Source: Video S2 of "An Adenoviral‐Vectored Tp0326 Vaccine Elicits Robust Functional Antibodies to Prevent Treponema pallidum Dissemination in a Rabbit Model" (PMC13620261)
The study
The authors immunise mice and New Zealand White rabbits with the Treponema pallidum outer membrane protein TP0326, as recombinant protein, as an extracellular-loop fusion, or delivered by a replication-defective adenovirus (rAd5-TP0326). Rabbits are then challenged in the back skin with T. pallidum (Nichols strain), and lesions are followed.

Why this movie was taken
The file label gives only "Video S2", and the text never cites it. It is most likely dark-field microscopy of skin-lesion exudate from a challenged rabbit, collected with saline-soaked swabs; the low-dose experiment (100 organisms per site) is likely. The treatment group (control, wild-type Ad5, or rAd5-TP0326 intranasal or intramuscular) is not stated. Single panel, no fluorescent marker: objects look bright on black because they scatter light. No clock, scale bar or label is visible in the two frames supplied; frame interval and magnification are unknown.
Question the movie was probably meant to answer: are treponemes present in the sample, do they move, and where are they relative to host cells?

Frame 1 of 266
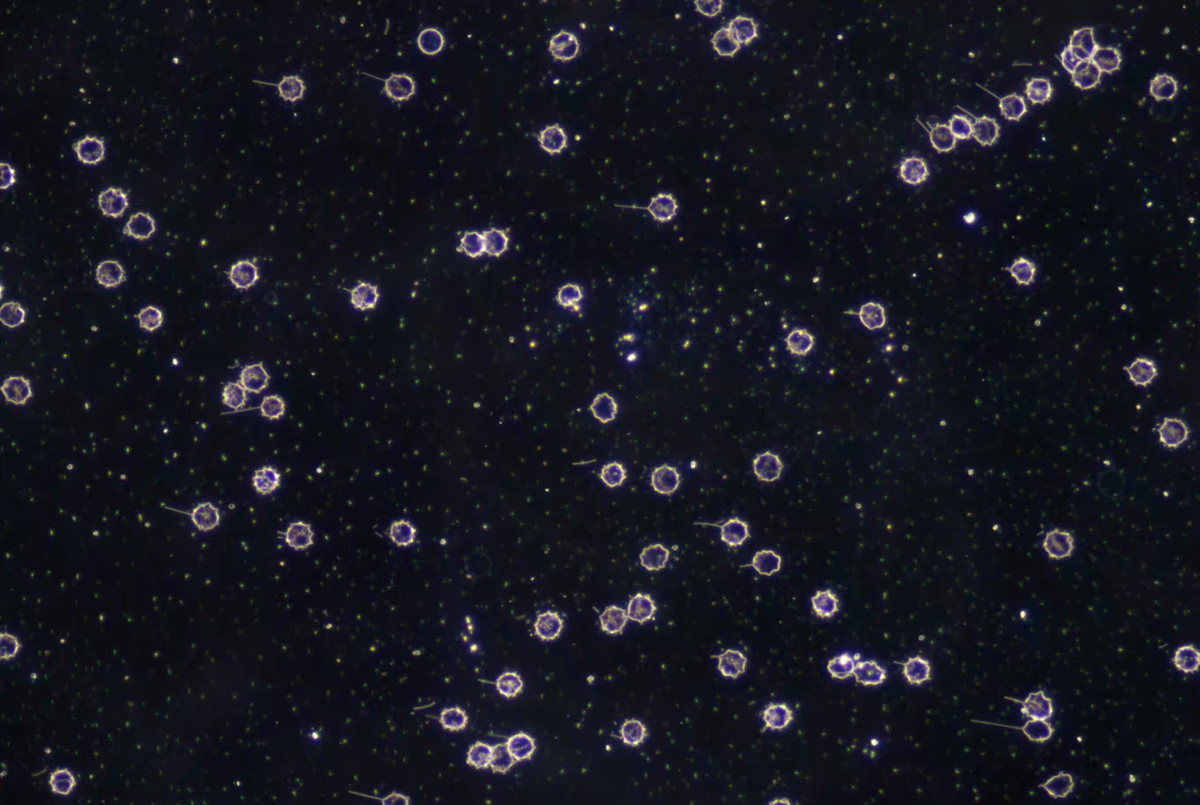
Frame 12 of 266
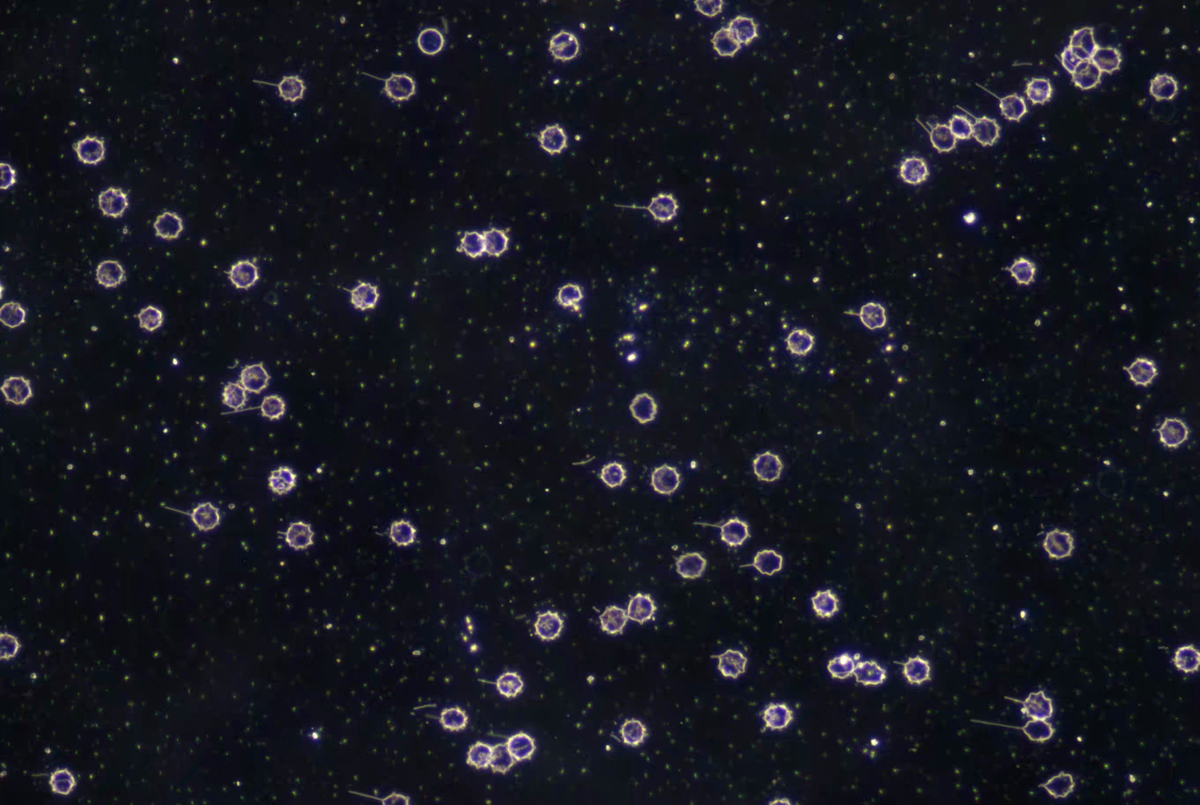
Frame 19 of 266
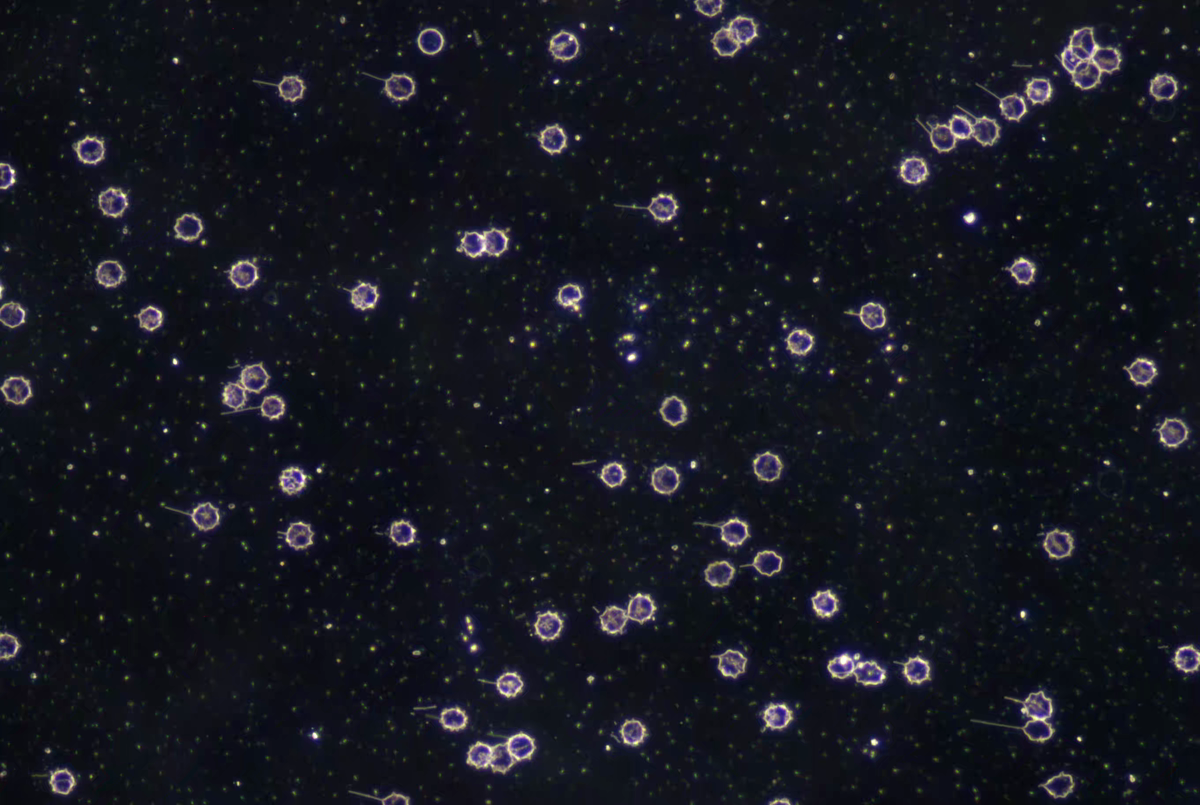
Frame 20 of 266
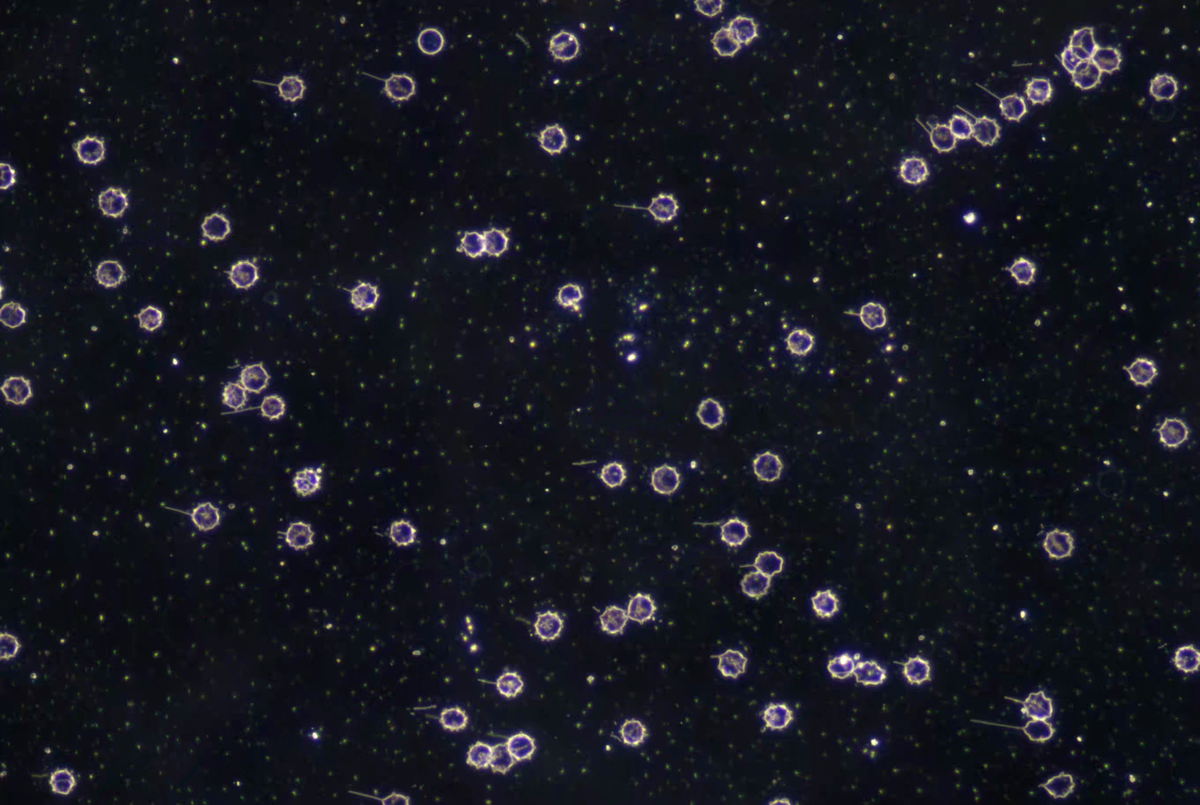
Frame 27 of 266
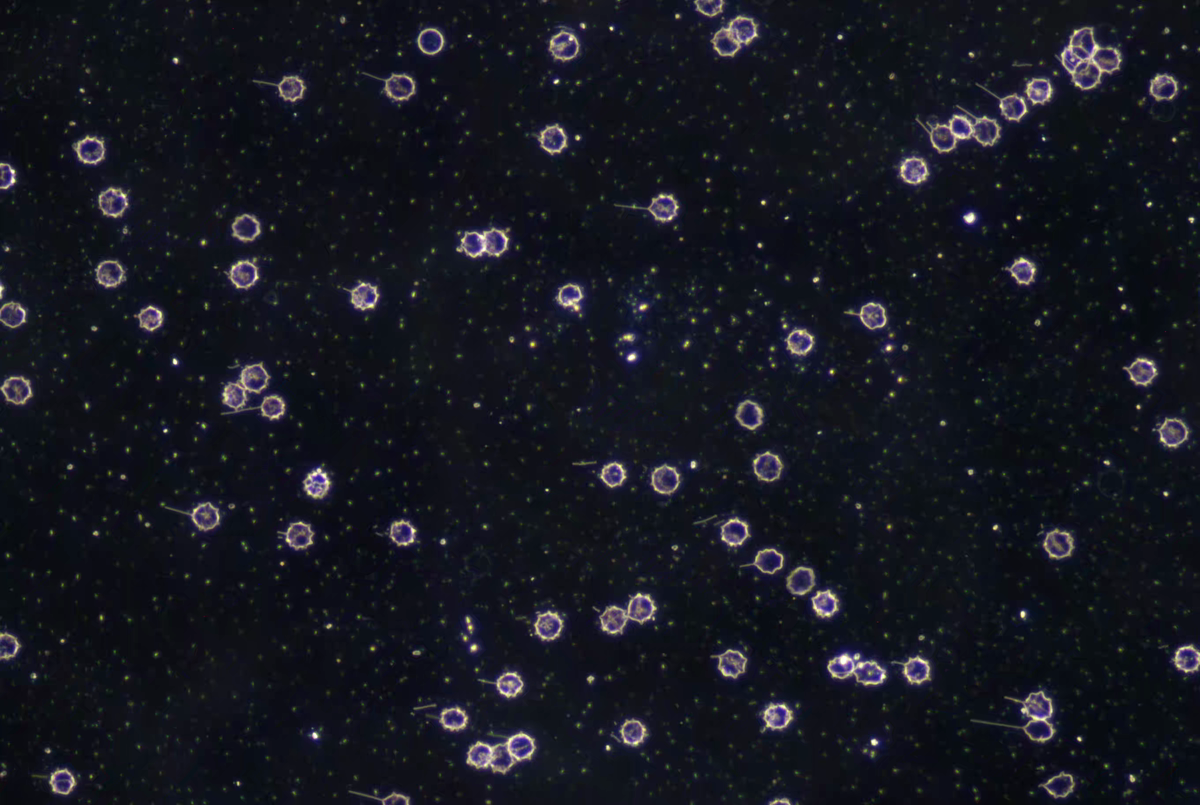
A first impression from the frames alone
An anchored free filament keeps changing between straight and bent shapes without leaving or shortening. The filament stays visibly separate from the neighbouring cell for the whole movie. It is roughly one erythrocyte diameter long. It alternates between nearly straight (for example frames 107, 114 and 144) and bowed or kinked (for example frames 1, 98–99, 129 and 220–234), with the downstream part swinging most. Some bends come while flow is steady, and around frames 249–251 two anchored filaments change in opposite directions, so a single drag change does not explain them all. Rabbit erythrocytes are typically about 6–7 µm wide, which puts the filament near the short end of T. pallidum length. Flagellar flexing by an attached live cell is possible, but so is thermal bending. This is the best place in the movie to look for motility.

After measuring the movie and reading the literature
Pinned thread waves randomly in the current
A thread about as long as a red blood cell is wide stays stuck at its upstream end while its free end wags irregularly; 9 of 10 pinned threads measured in two movies wag this way, and nothing measured requires more than fluid flow and thermal jostling, although there was no dead or still-fluid control.

The movie has no killed organisms, no stopped flow and no known frame rate, so the cause of the motion below is inferred.

Fluid moves left to right past erythrocytes and thin threads. The thread in question lies just upstream of a small spiky erythrocyte without visibly touching it. It is 24.4 pixels long, about one cell diameter, and does not shorten over 266 frames. Its upstream end is fixed to a tenth of a pixel, a bright spot a third of the way along is nearly fixed, and the rest swings through about 40 degrees. The first reader's description is right, except that frame 234 is no more bent than frame 114.

Is it swimming in place? Nothing measured requires it. The swing is near-Gaussian, forgets itself within about five frames and has no detected period. One bending shape carries 90% of the variance. A 6-pixel travelling wave of 0.2 pixel, added to the images at three periods, was recovered each time; none is present without it. Slow rhythms are a blind spot: a 5-degree sine at 12 frames would be missed.

Cell drift speed does not predict the angle, so the reader was right that a single drag change cannot explain it. The argument from frames 249-251 fails in the traced pair: one filament changed by an ordinary amount, the other not at all, and the image is refreshed there in both movies, as a keyframe would do.

Nine of ten hand-picked pinned threads in two movies swing alike; one barely moves. One free thread of equal length was tracked and went downstream.

Bends tend to reach the tip after the middle: the lag is positive in 10 of 10 threads, but not significant in this one alone (p = 0.11). Equilibrium without flow forbids such a lag. A clamped passive model gave too little; a passive rod on a soft pivot in flow gives enough. All these threads trail downstream, so flow and active waves cannot be separated. No passive model matched every number: the fitted memory is too long and the mid-to-tip ratio too small.

The source text reports motile treponemes in exudates but, in the passages read, neither analyses this filament nor cites Video S2. Its figures could not be opened. Treponemes held by one pole are known on epithelial cells and platelets, where rotation and flexing mark live cells.

I conclude that this is most likely passive bending of a pinned thread, probably a treponeme but not shown to be one. It is not evidence of motility.

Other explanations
1. Live treponeme flexing at a held pole (about 18%). For: size; single-pole attachment is in print; the base-to-tip lag has the sign an active wave from the held end would also give; passive models fit imperfectly. Against: no rhythm; no 6 px travelling wave. Limits: a tip-angle sine is detected from 3° at 5 frames and 4° at 8 frames; at 12 frames even 5° is missed. Slow or irregular flexing and rotation of an unresolved coil remain possible. In the longest residual band tested (about 8 px) a slow peak stands 105 times above the median and was not tested against a null.
2. Flow speed changes bending the rod. Not supported: drifting-cell speed against angle rho -0.03, p = 0.66; against deviation rho 0.03, p = 0.59. Local flow was not measured.
3. Compression or tracking artefact. Rejected for the main motion: pixels in the filament box change at 265 of 265 steps while the cell stays within 0.1 px SD. Accepted for the 249-251 refresh.
4. Fibrin or cell-membrane thread, not a bacterium (perhaps 20%, independent of whether motion is passive). For: thin threads run into many erythrocytes in Video S1, not counted. Against: a free rod of the same length drifts in the fluid (1 tracked). No marker settles it.

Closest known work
PMC13720188 (opened in passages), nearest: live imaging of T. pallidum with stable single-polar attachment to epithelial cells, opposite pole free. Same: one end held, other free. Differs: held on cultured cells; no bending statistics in the passages read.
PMC6338379 (opened in passages): dark-field video of T. pallidum on platelets; viability judged by rotation, flexing, bending and translation; one attached cell rotated at 2.68 Hz; heat-treated cells look alike but do not move. Same: tip-attached treponemes in dark field. Differs: platelets, 1000x magnification, known timing, killed control.
PMC12413778 (abstract seen; keyword reading returned no match): phase-contrast video of live chancre treponemes.
Four searches on spirochete or anchored-filament mechanics gave nothing closer.
Left as new: only shape statistics of hand-picked threads pinned in flow beside erythrocytes in exudate, probably on the slide surface.

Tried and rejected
- Periodic beating: not found; sensitivity from injected sines is poor at 12 frames or slower.
- Short travelling waves: not found; injections into traces and images are recovered at one wavelength, 6 px.
- Dependence on drifter speed: none. Shared motion of two filaments: none.
- Lag as proof of activity: rejected after the soft-pivot passive model reached it. My earlier bootstrap interval excluding zero for this filament (0.03-0.30) did not survive the time-flip null (p = 0.11).
- Opposite bending at 249-251: not seen in the traced pair, and coincident with an image refresh. A short thread by the cell near (735,530) looks changed there but was not traced.
- Bright spot at (675,547) as stationary reference: unusable (SD 0.4 px, range 2.9 px, probably disturbed by a passing cell); the erythrocyte was used.
- First crop looked in the wrong place; two scripts stopped with errors part-way and the missing parts were rerun.

